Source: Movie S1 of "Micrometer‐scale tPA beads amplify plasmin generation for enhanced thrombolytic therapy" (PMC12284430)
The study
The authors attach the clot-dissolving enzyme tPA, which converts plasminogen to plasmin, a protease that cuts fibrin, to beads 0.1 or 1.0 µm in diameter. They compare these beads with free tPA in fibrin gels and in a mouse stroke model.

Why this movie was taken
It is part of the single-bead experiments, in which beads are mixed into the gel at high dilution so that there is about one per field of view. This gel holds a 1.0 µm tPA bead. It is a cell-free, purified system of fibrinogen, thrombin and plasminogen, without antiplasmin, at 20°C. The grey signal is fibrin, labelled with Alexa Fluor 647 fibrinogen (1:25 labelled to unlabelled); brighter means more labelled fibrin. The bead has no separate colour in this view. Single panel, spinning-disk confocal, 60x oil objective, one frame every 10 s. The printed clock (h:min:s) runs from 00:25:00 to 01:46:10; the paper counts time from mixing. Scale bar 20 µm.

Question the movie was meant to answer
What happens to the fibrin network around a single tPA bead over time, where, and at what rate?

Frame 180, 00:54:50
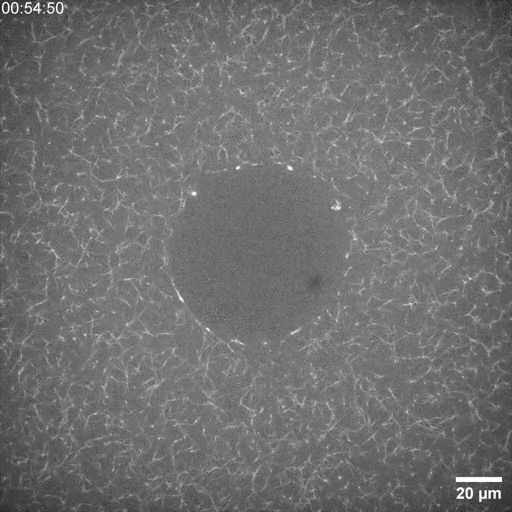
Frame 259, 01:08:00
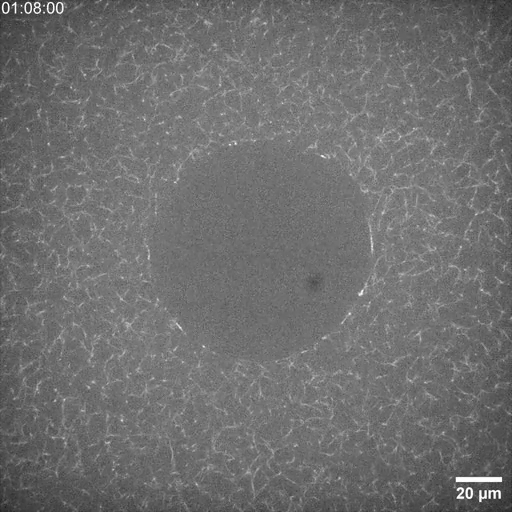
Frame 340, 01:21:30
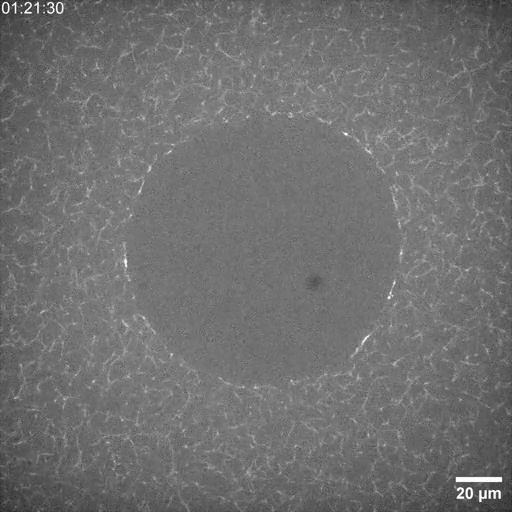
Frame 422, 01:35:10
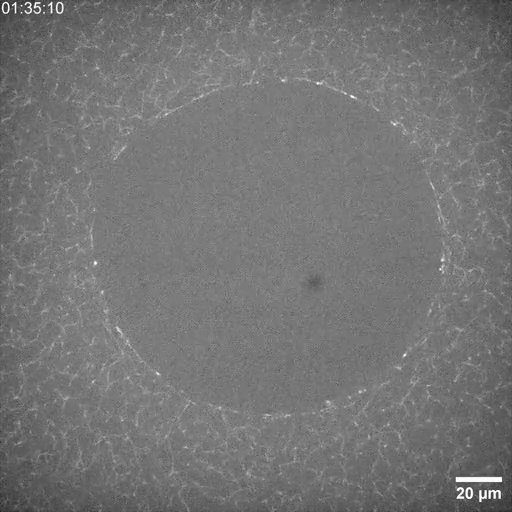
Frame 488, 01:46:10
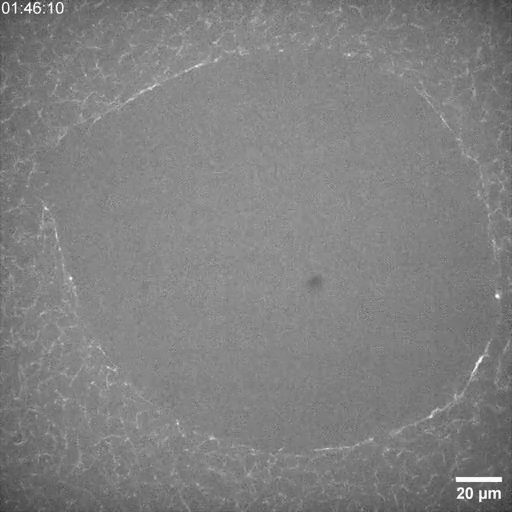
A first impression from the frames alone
Outward fibre displacement is confined to a narrow layer, too short-ranged for simple release of gel-wide tension. The notes measured about 1 µm outward shift at 6-9 µm ahead when the radius was about 58 µm, and over 2 µm later, but almost none beyond 20 µm. A hole in a uniform, linearly elastic, prestressed gel should displace its surroundings over a distance comparable to its radius, so at 20 µm ahead roughly 70-85% of the near-border shift should remain. The screening therefore needs explaining. Plasmin may already have softened a boundary layer that still looks intact, the fibres may buckle and compact nonlinearly, or the mesh may be anchored to nearby glass. The first option would make the displaced layer a mechanical readout of how far plasmin penetrates.

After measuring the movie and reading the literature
Clot fibres recoil mainly near the growing hole
In the one gel filmed, once the hole dissolved around a clot-dissolving bead was about 40 micrometres in radius, the surviving fibres shifted outward mainly within 10-20 micrometres of its edge, a shorter reach than a simple stretched elastic gel would give, and what limits the reach could not be tested.

Said first: what limits the recoil cannot be tested with these files. There is one gel, one focal plane, no height above the glass and no plasmin(ogen) channel for it; the other two movies are mouse arteries.

Fibrin fibres carry tension after polymerising, so a hole dissolved in the gel should let its surroundings spring back. How far? I tracked the mesh by image registration, removing translation and isotropic scaling. The observation holds in this gel. Over 13 minutes, as R grew from 60 to 76 µm, mesh 3-6 µm from the border moved out 1.14 µm, at 16-20 µm 0.40 µm, at 20-25 µm 0.28 µm, and beyond 40 µm essentially nothing. 'Almost none beyond 20 µm' is too strong: about a fifth remains. The effect is present in 13 of 13 four-minute intervals from frame 164, but not consistently in the six before it, two of which are inward.

Elastic decay of a free hole would follow 1/r (sheet) or 1/r² (sphere). From frame 164 to 452 both fit worse in 4 of 4 windows, even with the first 8 µm left out; best exponents are 4-10. The same tracker recovers artificial 1/r and 1/r² fields nearly correctly. The reader's 70-85% assumes a sheet; a sphere gives about 55%, still too much.

Whether the reach is a fixed length is open. The decay length rose from 9 to 15 µm as R went from 42 to 61 µm, in proportion to R, then fell to 9 µm at R = 75-86 µm. That counts against the simplest version of every explanation. Amplitude was about a fifth of front advance in 9 of 9 intervals from R = 51 µm.

Glass anchoring remains the plainest candidate: displacement in gels bonded to glass decays exponentially over 10-26 µm half-distances, similar to 6-10 µm here. But it predicts a constant length. A plasmin-weakened layer is the interesting rival: Figure 3 shows plasmin(ogen) fading outward over a similar distance by eye in another gel, and plasmin slackens single fibres uncut. Late texture and jitter changed consistently only in the last 4 µm; other bins were mixed, and the jitter test barely sees 0.05 µm. Nonlinear compaction at the rim is also possible.

The paper invokes taut-rope retraction but plots only halo diameter; its supplement text has no mechanics. New is only the measured profile. A z-stack with the same analysis would decide.

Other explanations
(1) Plasmin-softened layer ahead of the border, ~27%. For: Figure 3 plasmin(ogen) is strongest at the rim and fades over roughly 10-25 µm, by eye, in another gel; plasmin makes single fibres lose prestrain uncut; L fell as the front sped up, though L was not simply inverse to speed. Against: from frame 256, tracked mesh 4-25 µm ahead keeps 0.97-1.13 of far-gel texture; only the last 4 µm has jitter consistently raised (1.11-1.29, single errors 0.09-0.29). Mixed: isolated bins reach jitter 1.19 at 8-12 and 16-20 µm, and texture was 0.86-0.88 at 12-25 µm in frames 112-160, before the recoil was clear. Control: 0.1 µm injected jitter is seen (0.091 vs 0.063), 0.05 µm barely (0.067 vs 0.062); modest softening would be missed, and jitter is not stiffness.
(2) Nonlinear network (buckling, compaction), ~22%. For: bundles at the rim; texture 1.04-1.26 in the last 4 µm after frame 256; constant n=5-6 from R=42 to 61, i.e. scaling with R. Against: models of contracting cells give n<1, though loading is opposite.
(3) Free linear elasticity, ~6%: disfavoured by checks. A sphere (n=2) leaves about 55% at 20 µm ahead of R=58; the reader's 70-85% is for a sheet. 
(4) Slow drainage ahead of the front, ~2%: would need D about 0.2 µm²/s, far below expectation for fibrin (established knowledge, untested).
(5) Artefact, ~8%: translation and isotropic scaling were fitted out and the result survives leaving out 8 µm; out-of-plane motion and survivor bias at the rim are not excluded.

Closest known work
Nearest: PMC6027966 (opened), displacement around cell colonies on glass-bonded gels decays exponentially, half-distance 10.3 or 25.7 µm; same form and scale, but polyacrylamide pulled by cells, no lysis. PMC12284430 (source, opened): same gel, retraction invoked, range not measured. PMC4340865 (opened): single fibres prestrained, lose prestrain under plasmin. PMC10081780 (opened): cut fibres recoil and bundle. PMC5547096 (opened): lysis-front velocity; cites Sakharov 1995 on superficial plasminogen accumulation (not opened). PMC11244807 (opened): power-law displacement in fibre networks, n<1 for contraction. Left as new: a measured displacement profile ahead of a lysis front, in one gel. Searches 18, 19, 21-24, 26-29 showed none in titles or openings; older non-PMC papers were not reachable.

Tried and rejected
My earlier reading that the layer has a fixed thickness was withdrawn: L rises with R from 42 to 61 µm and then falls. Two runs returned no output and were split. Softening readouts were near the noise floor and mixed. No range is claimed before frame 164, where fits are unstable or slightly inward. Windows overlap, so fit costs were not turned into p values; intervals come from a bootstrap over 12 angular sectors. The Figure 3 plasmin(ogen) profile was judged only by eye.

